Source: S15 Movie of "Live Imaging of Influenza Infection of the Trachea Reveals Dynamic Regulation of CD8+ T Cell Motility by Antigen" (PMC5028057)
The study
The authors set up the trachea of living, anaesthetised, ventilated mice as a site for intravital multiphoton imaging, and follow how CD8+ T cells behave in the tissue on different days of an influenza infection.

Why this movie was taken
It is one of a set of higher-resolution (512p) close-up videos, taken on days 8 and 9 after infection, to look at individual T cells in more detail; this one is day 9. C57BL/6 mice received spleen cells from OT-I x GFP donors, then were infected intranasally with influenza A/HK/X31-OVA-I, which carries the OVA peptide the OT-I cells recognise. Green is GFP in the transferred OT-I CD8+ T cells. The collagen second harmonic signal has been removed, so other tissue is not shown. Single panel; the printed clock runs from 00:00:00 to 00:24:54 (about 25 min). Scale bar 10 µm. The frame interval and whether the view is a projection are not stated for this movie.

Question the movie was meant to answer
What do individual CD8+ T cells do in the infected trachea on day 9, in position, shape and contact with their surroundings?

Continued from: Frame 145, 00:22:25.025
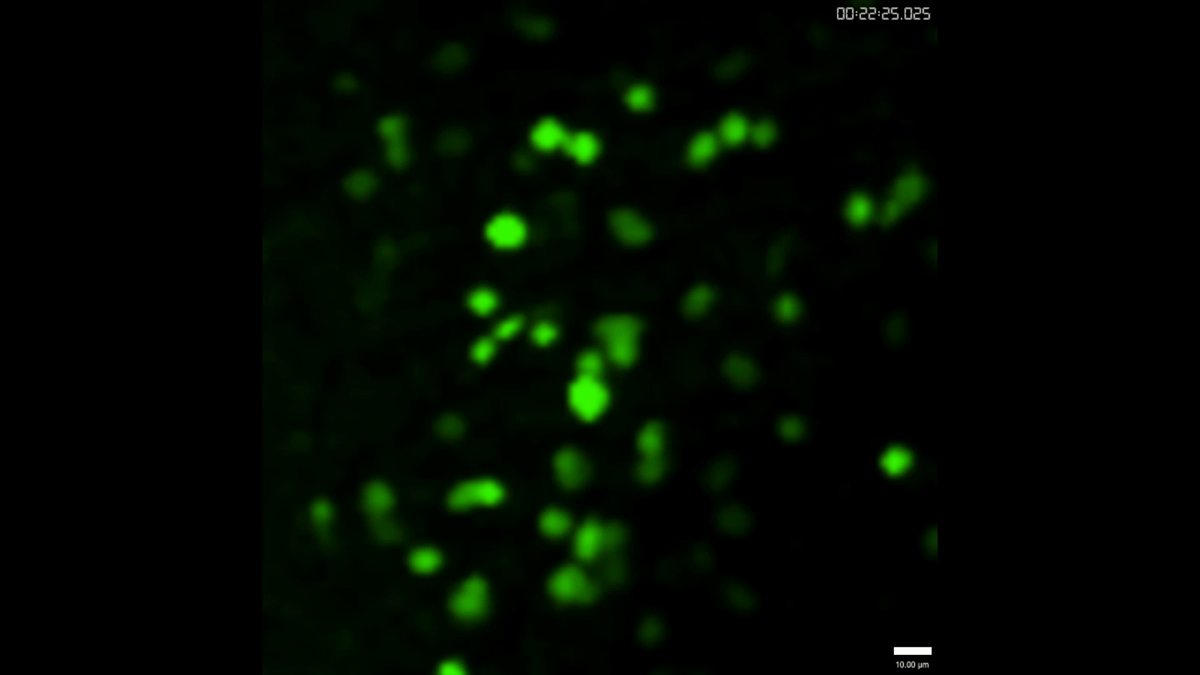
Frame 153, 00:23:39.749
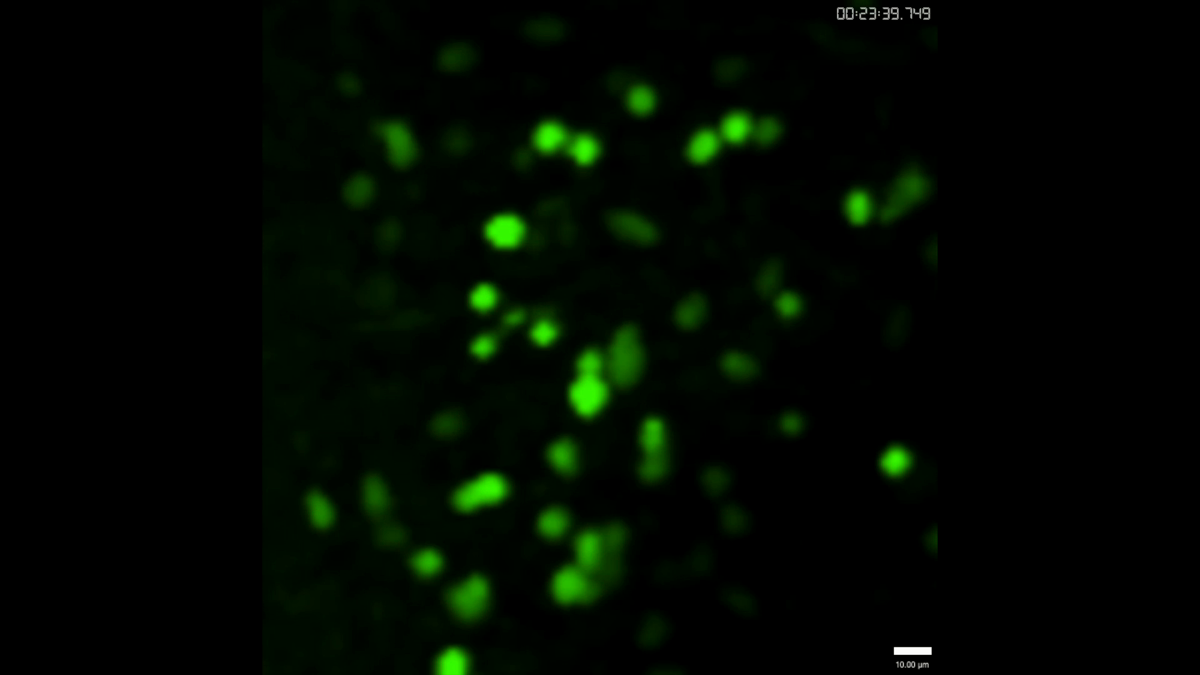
The OT-I crawler that had reached the large central cell now glides along it. Its lower tip advances about 6 µm (roughly 5 µm/min) while its rear follows by about 2–4 µm, turning the blunt wedge into a spindle about 16–17 µm long that lies against the knob. This is another extension phase of the stepwise cycle, with the front outrunning the rear.

Left of centre, the thin body shrinks and dims to about half but keeps a faint link to the small oval, which also dims slightly and does not grow. Cytoplasm has therefore not simply flowed back; the thin part has probably moved out of focus. Whether it is one drawn-out cell, two new daughters or a second thin cell stays open.

Brief contacts keep recurring: right of centre, the faint visitor comes back about 6 µm to its stationary neighbour, and at the lower left the bridging cell separates from its upper neighbour again. Beside it, the crawler loses its faint tail and becomes a smooth oval, as when a uropod is drawn in. Both bright pairs and the tight group hold, so retention persists.

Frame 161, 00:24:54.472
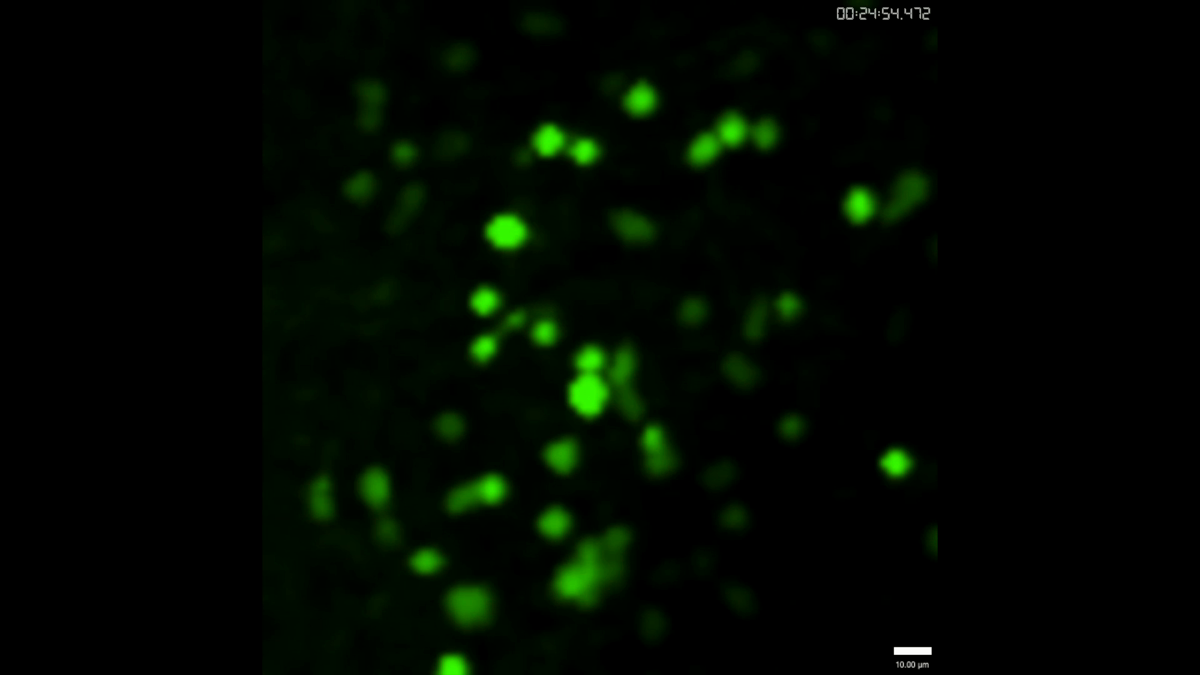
The gliding OT-I crawler slips along the large central cell instead of stopping. Its leading tip advances about 8 µm (6–7 µm/min) and its rear about 5–6 µm, leaving a thin, bent body about 18–20 µm long that still lies alongside, probably squeezed between unlabelled obstacles, though its waist could mean two overlapping cells. The central cell's knob is now round and bright above a clear waist, strongly favouring a second T cell. Left of centre, the thin body and small oval stay in place, still joined by a narrow bridge.

Right of centre, the faint visitor shifts about 11–12 µm but stays near its stationary neighbour. At the upper left, a single elongated body gives way to a small round cell, with two dim cells newly placed nearby, so it may have been an overlap. In the lower left, the merged bright body draws out into a bright round end and a dimmer one about 10 µm apart, which fits the two T cells that joined there early on.

Most round cells, both bright pairs and the tight group hold to the end. Over 25 minutes, day 9 thus shows mainly local retention with reversible probing and a motile minority; whether antigen or adhesion holds them remains unseen.

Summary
OT-I effector CD8+ T cells, all carrying one antigen receptor, occupy the day 9 airway wall densely. Over 25 minutes they show two behaviours side by side. Most are compact and locally held: between samples about two thirds of the detected cells, and nearly four fifths of the bright ones, move no more than 2 µm. About twenty stay within 4 µm throughout, and one tight group and a bright pair near the top persist from 00:00 to 24:54.

A minority crawls, typically at about 2–8 µm/min between sampled frames. The clearest crawler appears to squeeze past a bright pair near the top (02:29–06:13), polarises at 11:12, and then alternates stretching and shortening. It moves about 50 µm from its 07:28 position and at 24:54 is sliding along the large central cell. Actin-driven protrusion and myosin contraction probably power this cycle. Other motile cells make and break contacts locally: the shuttler near the top leaves its partner after 01:14, is back at 04:59, leaves again at 12:27 and returns by 13:42. Several apparent protrusions, notably the central cell's knob and the lobes of a lower-left body where two cells joined by 06:13, were probably neighbouring cells. No killing was identified. One round cell left of centre splits its signal between two linked bodies at 22:25, through drawing out or division, which this label cannot tell apart.

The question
The movie answers partly. Position and shape are fairly clear: most OT-I cells are round and locally retained (compare 00:00, 12:27 and 24:54), while a few elongate and crawl. Because stationary and moving cells coexist, tissue drift cannot explain the movement.

Contact is less clear. Some T cells stay side by side throughout, and others touch briefly and repeatedly, but overlap in depth can mimic contact. Epithelium, vessels, antigen-presenting cells and virus are unlabelled, so what holds the anchored cells is unseen. In the same infection model, virus is cleared by day 9 and cells switch from arrest on day 8 to faster but still confined movement (PMC7444504). This field shows the confinement but is quiet; the study's other day 9 close-up looks livelier, so one movie cannot represent the day. Sampling every 75 seconds misses short events, understates speed and leaves some identities uncertain.

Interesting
1. Some T cells return to the same places: the shuttler near the top, the faint visitor right of centre, the lower-left bridging cell, and a lower-left crawler that seems to alternate between two sites about 15–20 µm apart, never clearly occupying both at once. They may be confined by tissue structure, or drawn to local antigen or chemokine; blocking chemokine-type receptor signalling slows day 9 cells (PMC7444504). Confidence is moderate for the shuttler and the alternating crawler, lower for the faint cells, where depth changes remain possible. Test with faster 3D tracking, labelled antigen-presenting cells, and MHC class I or chemokine-receptor blockade.

2. Cells sharing one receptor differ strongly in motility, and the gliding crawler slides along the central cell without visibly stopping. Differences in integrin use, antigen contact or tissue-residency programme could explain this. The split is well supported, its cause is not. Test with a calcium or Nur77 reporter, CD69/CD103 labelling and integrin blockade.

3. The tight group reshapes internally but never disperses. It could mark a former infected focus, a niche around antigen-presenting cells, or progeny of local division. Retention is fairly certain, direct contact is not. Test with fluorescent reporter virus, multicolour OT-I transfer and EdU labelling.

